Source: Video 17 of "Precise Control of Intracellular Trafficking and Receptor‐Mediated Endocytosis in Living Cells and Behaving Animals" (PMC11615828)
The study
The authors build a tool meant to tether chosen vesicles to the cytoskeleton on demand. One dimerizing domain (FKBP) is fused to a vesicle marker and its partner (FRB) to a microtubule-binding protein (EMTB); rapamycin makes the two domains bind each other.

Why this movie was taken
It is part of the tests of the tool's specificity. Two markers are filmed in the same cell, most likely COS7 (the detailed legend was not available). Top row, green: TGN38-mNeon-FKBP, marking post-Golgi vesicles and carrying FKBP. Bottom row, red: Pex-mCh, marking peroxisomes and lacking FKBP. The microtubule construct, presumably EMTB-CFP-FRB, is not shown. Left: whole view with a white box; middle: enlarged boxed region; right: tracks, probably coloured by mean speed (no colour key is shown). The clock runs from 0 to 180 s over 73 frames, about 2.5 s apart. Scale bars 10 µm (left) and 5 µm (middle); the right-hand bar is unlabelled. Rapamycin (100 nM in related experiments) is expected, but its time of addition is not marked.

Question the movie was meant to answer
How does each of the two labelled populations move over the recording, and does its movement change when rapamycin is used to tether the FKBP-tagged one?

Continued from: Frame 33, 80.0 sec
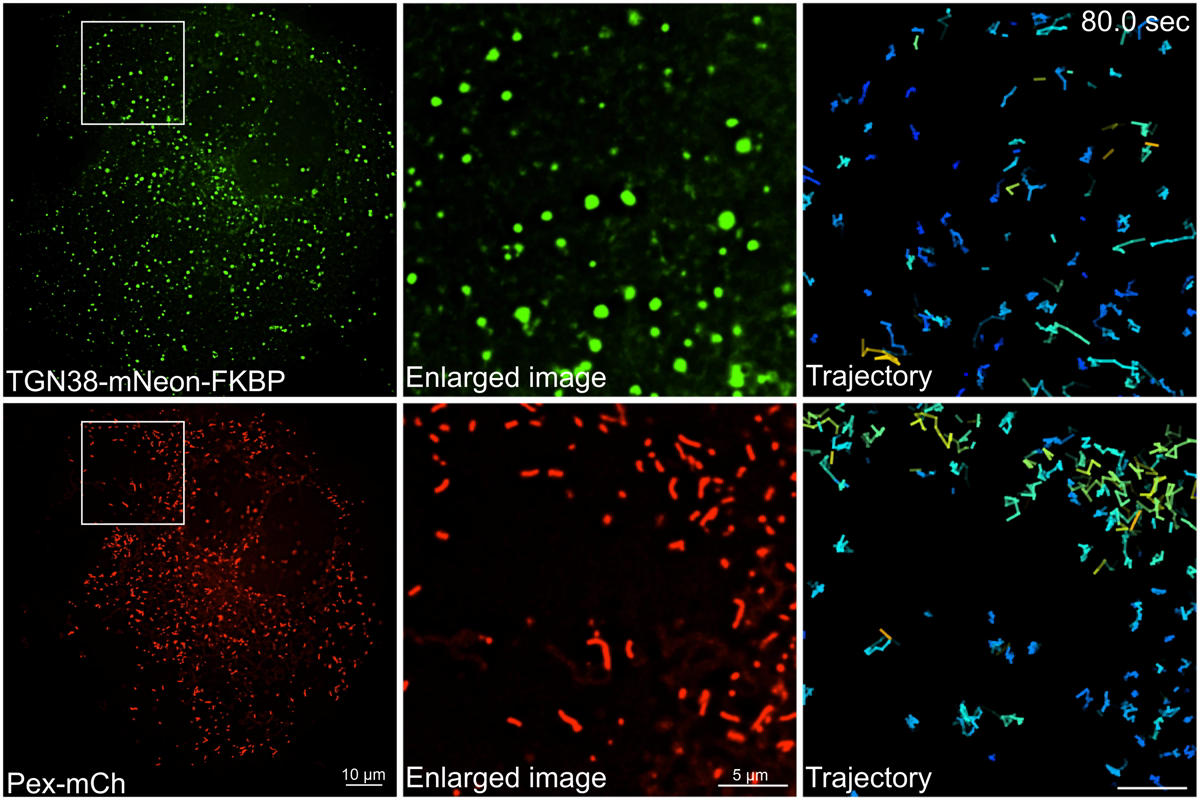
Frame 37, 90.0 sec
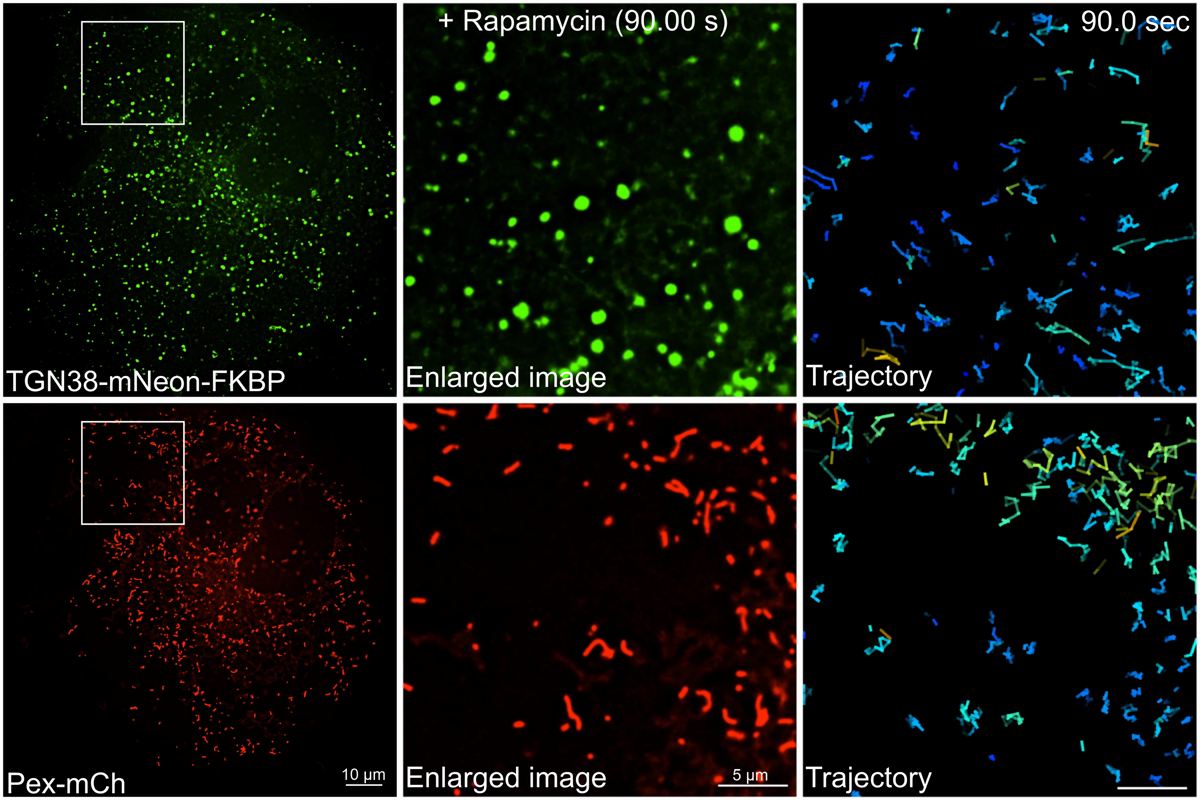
Rapamycin is added now, as the label at 90 s shows, so these last 10 s complete the untethered baseline, and it is a lively one. Several TGN38 vesicles make runs of 2-3 µm, among them the small inward-moving one from the last interval, and the population takes larger steps than at any earlier time, about 0.34 µm per 2.5 s on average. The other, locally moving large vesicles are probably limited by weak or opposing motors, cytoplasmic drag or perhaps EMTB crowding the tracks.

Two neighbouring TGN38 vesicles close from about 2 µm to about 1 µm by 85 s, then part to about 2.5 µm without fusing. Peroxisomes still turn and bend: two aligned rods separate from about 2 to 4 µm, and a long one curls into an arch.

Rapamycin must still enter and bridge FKBP to FRB, which in other cells takes seconds to minutes (PMC2845799), so no response is expected yet. Specific tethering should now suppress TGN38 runs and jumps while sparing peroxisomes.

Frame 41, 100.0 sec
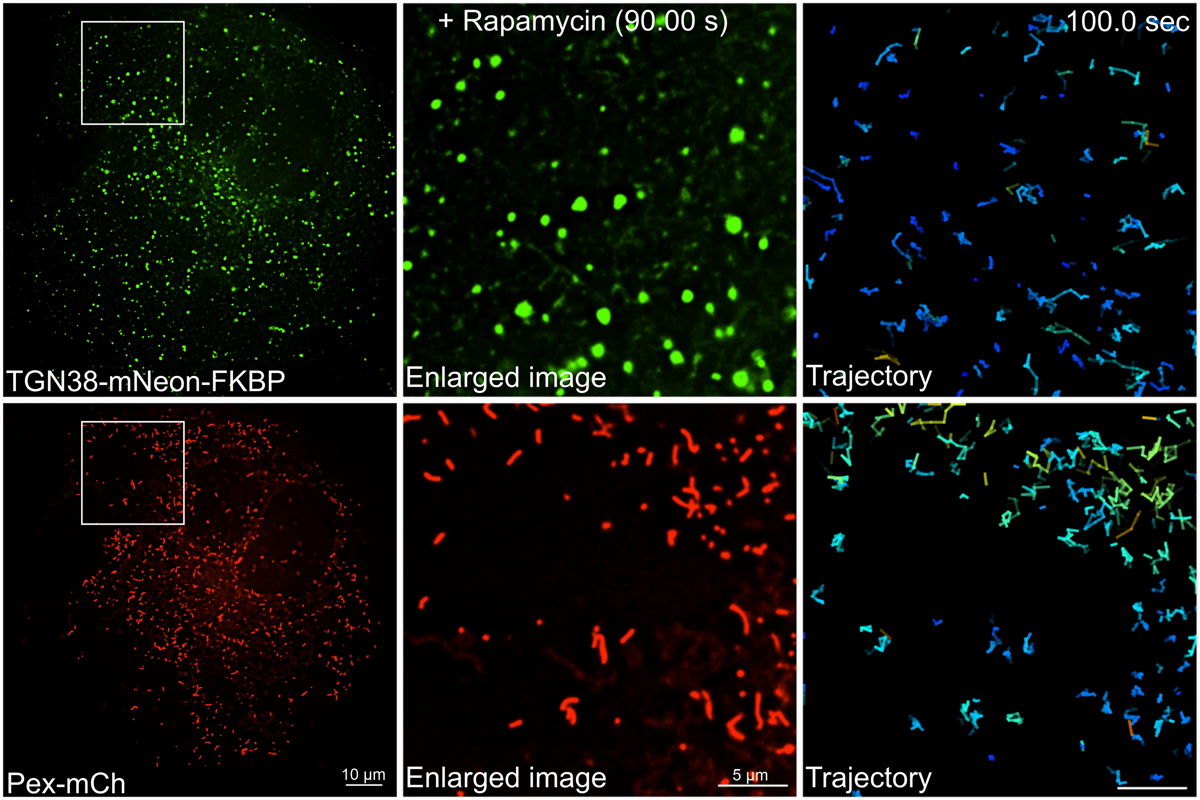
TGN38 vesicles already begin to slow over these first 10 s after rapamycin, while the peroxisomes stay restless: the average TGN38 step falls from about 0.34 µm just before the drug to 0.19 µm per 2.5 s by 100 s. Because directed runs were common just before, this drop is a real early sign of capture rather than a lull. Many large vesicles now shift by less than half a micrometre. Capture is not complete: near the periphery a small vesicle parts from a larger one it was touching and moves about 1.3 µm, another creeps a similar distance, and a member of the central pair steps roughly 0.8 µm after 97.5 s. Faint TGN38 threads also become clearer from 95 s, some of them continuous lines; they may be endosomal or trans-Golgi tubules starting to settle along microtubules.

Peroxisomes keep their motors and tracks: one isolated rod swivels through nearly every orientation in place, another drifts about 2 µm while turning upright, and the arch unfolds into a mostly upright form. Rapamycin therefore causes no immediate general block.

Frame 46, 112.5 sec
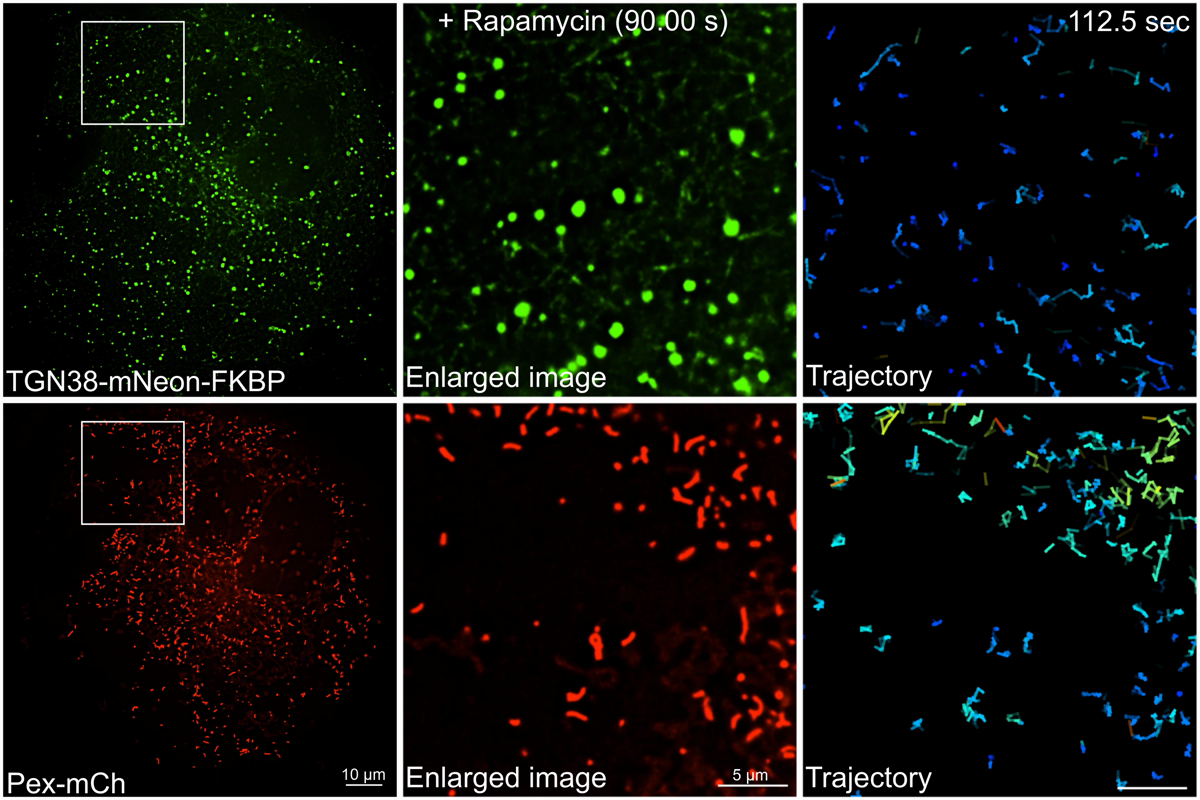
The tool is now engaging strongly: the average TGN38 step falls to roughly 0.15 µm per 2.5 s, about half its pre-drug value, while peroxisome steps do not fall. TGN38 signal also spreads along fine threads. The thread pattern, which used to change from frame to frame, becomes stationary by about 107.5 s and covers nearly twice its pre-drug area. That fits FKBP-bearing carriers or tubules being docked on EMTB-coated microtubules as rapamycin bridges FKBP to FRB. Several threads that were continuous at 97.5-102.5 s look punctate by 112.5 s, so tubules may be breaking into beads.

Capture is still incomplete. One vesicle jumps about 1.7 µm between 102.5 and 105 s, apparently along a thread that remains behind it, and a large one in the inner, lower part creeps about 1.3 µm at roughly 0.1 µm/s until 112.5 s.

Peroxisomes still feel active pulling. An isolated rod tilts, stands upright and then lies flat. In the lower group a long arc at 107.5 s becomes two bodies by 110 s; it looked like two rods meeting at an angle before, so parting of touching organelles is likelier than fission.

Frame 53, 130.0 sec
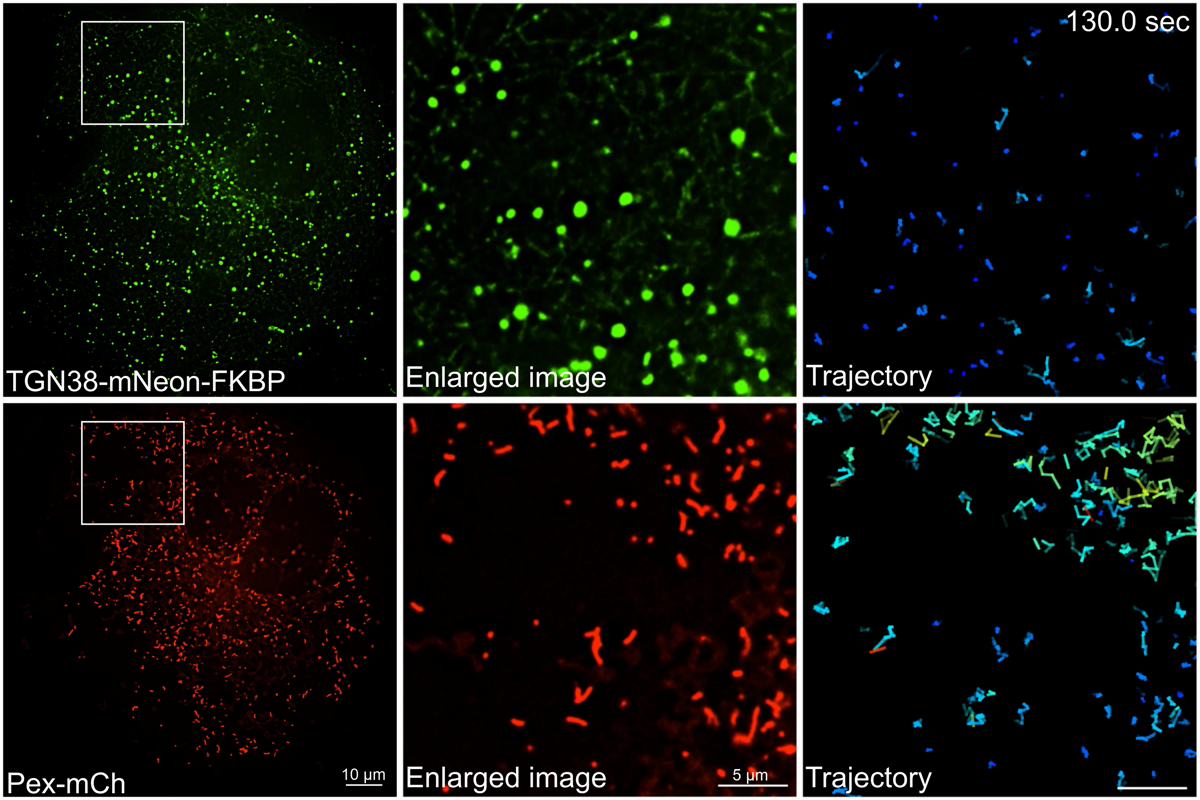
Rapamycin now appears to have tethered most of the TGN38 population. The average step has fallen to about 0.08 µm per 2.5 s, roughly a quarter of its pre-drug value, and nearly nine in ten tracked vesicles stay within half a micrometre of their places over these 17.5 s. Most tracks collapse to slow dots. The display drops old tracks, but peroxisome tracks in the same display remain long and angular, so fading alone does not explain the loss.

TGN38 signal also lines up along beaded, stationary threads, clearest toward the periphery. These are probably microtubules decorated by captured small carriers or by tubules that have pearled. TGN38 spans the membrane, so only a cleaved FKBP-bearing fragment could coat them directly. Capture is incomplete: a faint spot makes a new track of 1-2 µm around 125 s.

Peroxisomes still twist: two roughly parallel rods touch at 120 s and part again, the upper of the two profiles folds into a V, and a looped profile opens into a longer, forked shape. Their continued motion argues against general poisoning of motors or tracks and supports FKBP-specific anchoring.

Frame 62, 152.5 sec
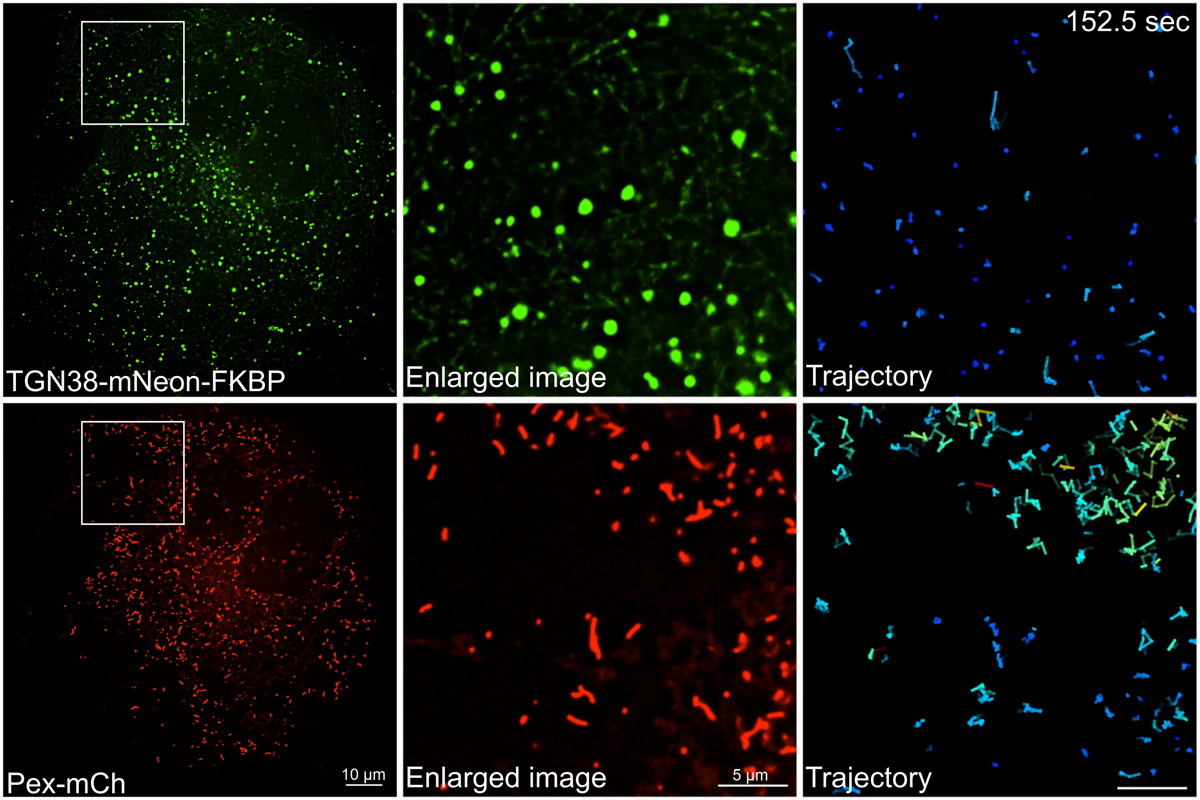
The tethered state is holding. Most large TGN38 vesicles stay within about half a micrometre of where they were over 22.5 s, and their tracks are short, slow dots, as expected if rapamycin-bridged FKBP and FRB hold them against their motors. A lasting hold also makes a chance lull in transport less likely. Capture is still incomplete: two new tracks of roughly 2-3 µm appear, one near the periphery by 140 s and one deeper by 150 s. They probably belong to small carriers with few bridges, or to carriers moved by a sliding microtubule.

The beaded TGN38 threads keep the same layout and gain little further signal, so most of what can dock has probably done so. Rows of puncta fit captured small carriers along microtubules, or tubules that pearled when they were anchored.

Peroxisomes remain active: a peripheral rod goes from upright to flat by 150 s and then tilts up again, the V in the lower group repeatedly bends and reopens, and the crowded upper group keeps producing angular tracks. Their motors and tracks therefore still work, which supports FKBP-specific anchoring.

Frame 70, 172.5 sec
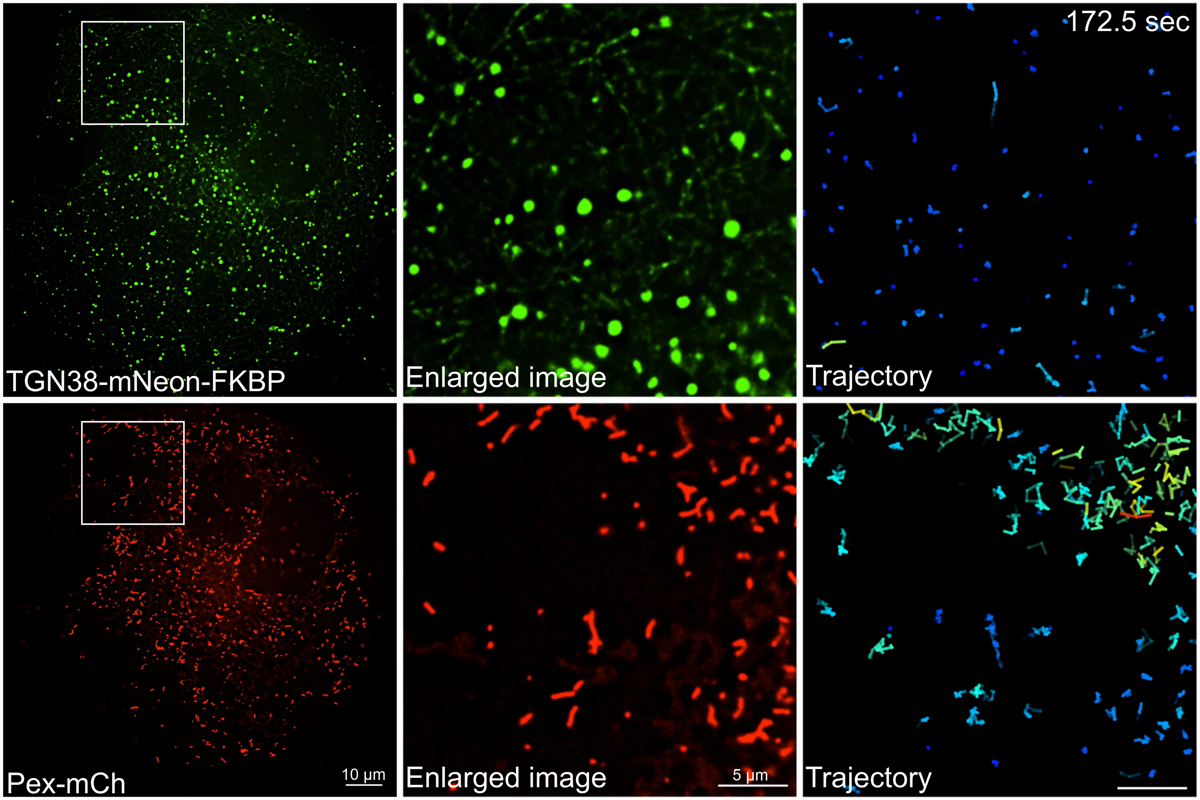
The tethered state persists: large TGN38 vesicles still move no more than about half a micrometre from their places over 20 s, with no long run among them. The beaded TGN38 threads also keep much the same layout, as expected if small captured carriers stay docked along fairly stable microtubules. One exception is a new, faster track near the periphery, which lengthens to nearly 2 µm between 170 and 172.5 s. A carrier with few FKBP-FRB bridges may have escaped, although a linking error is possible.

Peroxisomes remain active. In the lower group, two roughly parallel rods bend and close into a forked arrangement, a small peripheral pair turns from side-by-side to stacked, and the crowded upper group keeps making long, angular tracks. A central peroxisome flexes at one end but hardly travels; slow peroxisomes in this area predate rapamycin, so they do not suggest off-target tethering. The selective loss of movement therefore supports FKBP-dependent anchoring, though one cell cannot exclude every other cause.

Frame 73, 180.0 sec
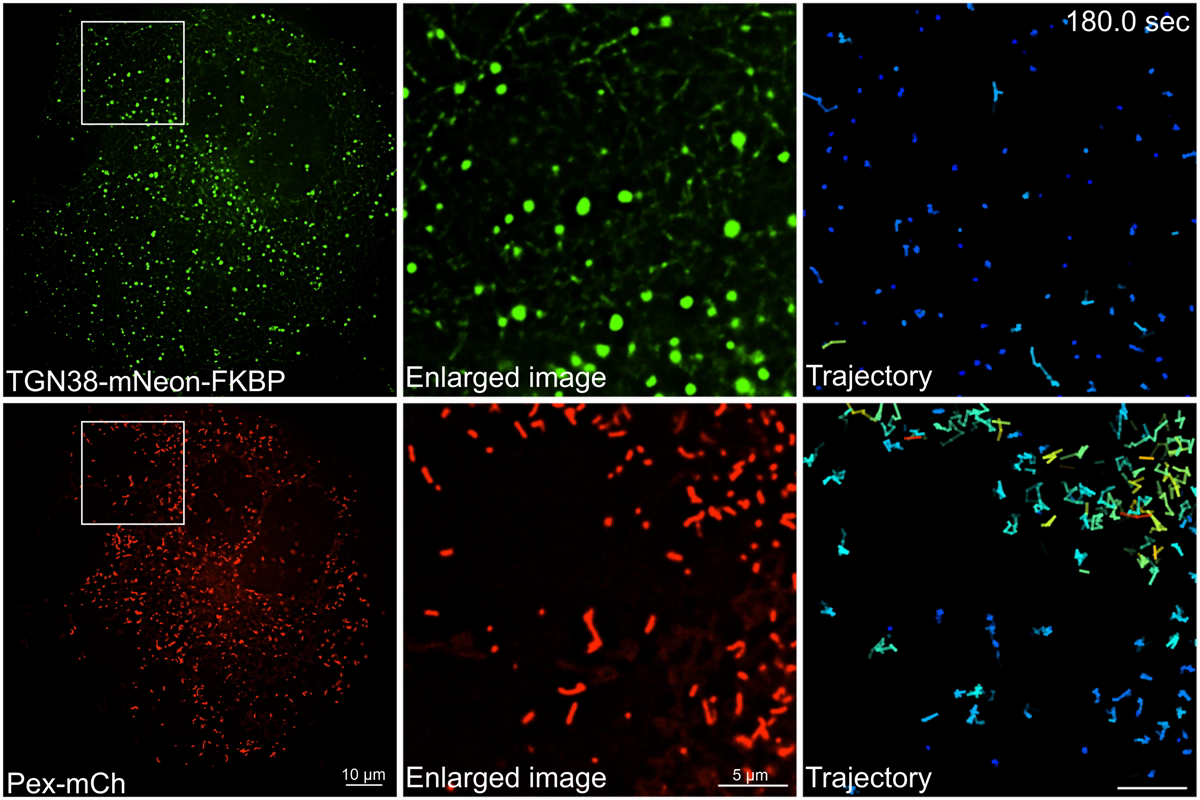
The selective hold lasts to the end of the recording, 90 s after rapamycin. The large TGN38 vesicles keep their places and the beaded threads keep their layout, so bridged FKBP and FRB probably still outweigh most motor pulling. The hold remains leaky: two slow TGN38 tracks, one at the peripheral edge and one in the inner, lower part of the region, lengthen to roughly 2.5-3 µm. Loosely bridged carriers or sliding microtubules could explain them. The faster peripheral track from 172.5 s gains no further length, so that movement was brief.

Peroxisomes are still actively turned. Two isolated peripheral rods swing upright by 175 s and nearly flat by 177.5 s, an upright rod farther inward also falls flat by then, and a rod in the lower group bends into a shallow U.

Overall, TGN38 runs and jumps become rare after rapamycin while peroxisome shuffling continues. That supports FKBP-dependent anchoring with microtubules and motors still working, although no vehicle control is shown here.

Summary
Kinesin and dynein probably move TGN38 vesicles and peroxisomes along the same microtubules. Rapamycin should bridge FKBP on TGN38 vesicles to FRB on the presumed EMTB construct, leaving FKBP-free peroxisomes unanchored.

From 0 to 90 s, before rapamycin, many large TGN38 vesicles stay local, but the population steps about 0.3 µm per 2.5 s, with micrometre jumps and runs at about 0.3-0.6 µm/s, such as a 3 µm run by 40 s and one of nearly 4 µm ending near 80 s. Runs are common just before the drug. Peroxisomes swivel, bend and shuffle, stepping about 0.38 µm, with little sustained travel.

After rapamycin at 90 s, TGN38 steps begin to shrink within 10 s, are about half by 100-112.5 s and level off at about 0.08 µm from 120 s to the end. From 95 s TGN38 threads emerge; they become stationary by about 107.5 s and beaded by 112.5-130 s. A few vesicles still escape. Peroxisomes keep stepping as before, which argues against general failure of motors or tracks.

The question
The movie answers it clearly for this cell, but only partly for mechanism. TGN38 vesicles mix local jiggling with directed runs before rapamycin (40 and 80 s), then lose about three quarters of their average step (130-180 s). Peroxisomes go from about 0.38 to 0.37 µm per 2.5 s, so they are not slowed. The whole-cell view shows the same split, so it is not confined to the boxed region. Because both markers share one cell, this supports selective, FKBP-dependent anchoring. Companion movies of the same study agree: TGN38 without FKBP keeps moving in rapamycin, TGN38-FKBP keeps moving in DMSO, and peroxisomes do stop when they carry FKBP, so sparing here is not because peroxisomes cannot be held. The microtubule construct is not shown here, so attachment to microtubules is inferred. This recording is one cell without its own vehicle control.

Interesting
1. TGN38 threads become stationary and beaded after rapamycin (95-130 s). A mobile tubule about 6 µm long is visible without the drug (45-57.5 s), and some threads are continuous at 97.5-102.5 s before turning punctate. Anchored tubules may therefore be stretched and pearl along microtubules, or small carriers may collect there. I am confident of the change but not of its structure. Imaging EMTB and a membrane dye at super-resolution, with and without nocodazole, would test this.

2. Peroxisomes move about twice as fast in the crowded upper, inner group (about 0.5 µm per 2.5 s) as in the group below it (about 0.2 µm), both before and after rapamycin. Local differences in microtubule dynamics, motor recruitment or ER contacts could explain this; in other cells, losing the peroxisome-ER contact raises motility (PMC6307868) and losing Miro1 lowers short-range oscillation (PMC6284566). Crowding may add some linking errors. Faster imaging with microtubule and ER markers, then loss of Miro1 or of ACBD5-VAPB contacts, would separate these causes.

3. Faint, winding structures appear in the Pex-mCh channel in the lower part of the region (0, 40 and 80 s). Some peroxin may be mistargeted to mitochondria or ER, perhaps through overexpression. I am unsure, since autofluorescence or bleed-through is possible. Co-labelling these organelles at lower expression, beside untransfected cells, would test it.

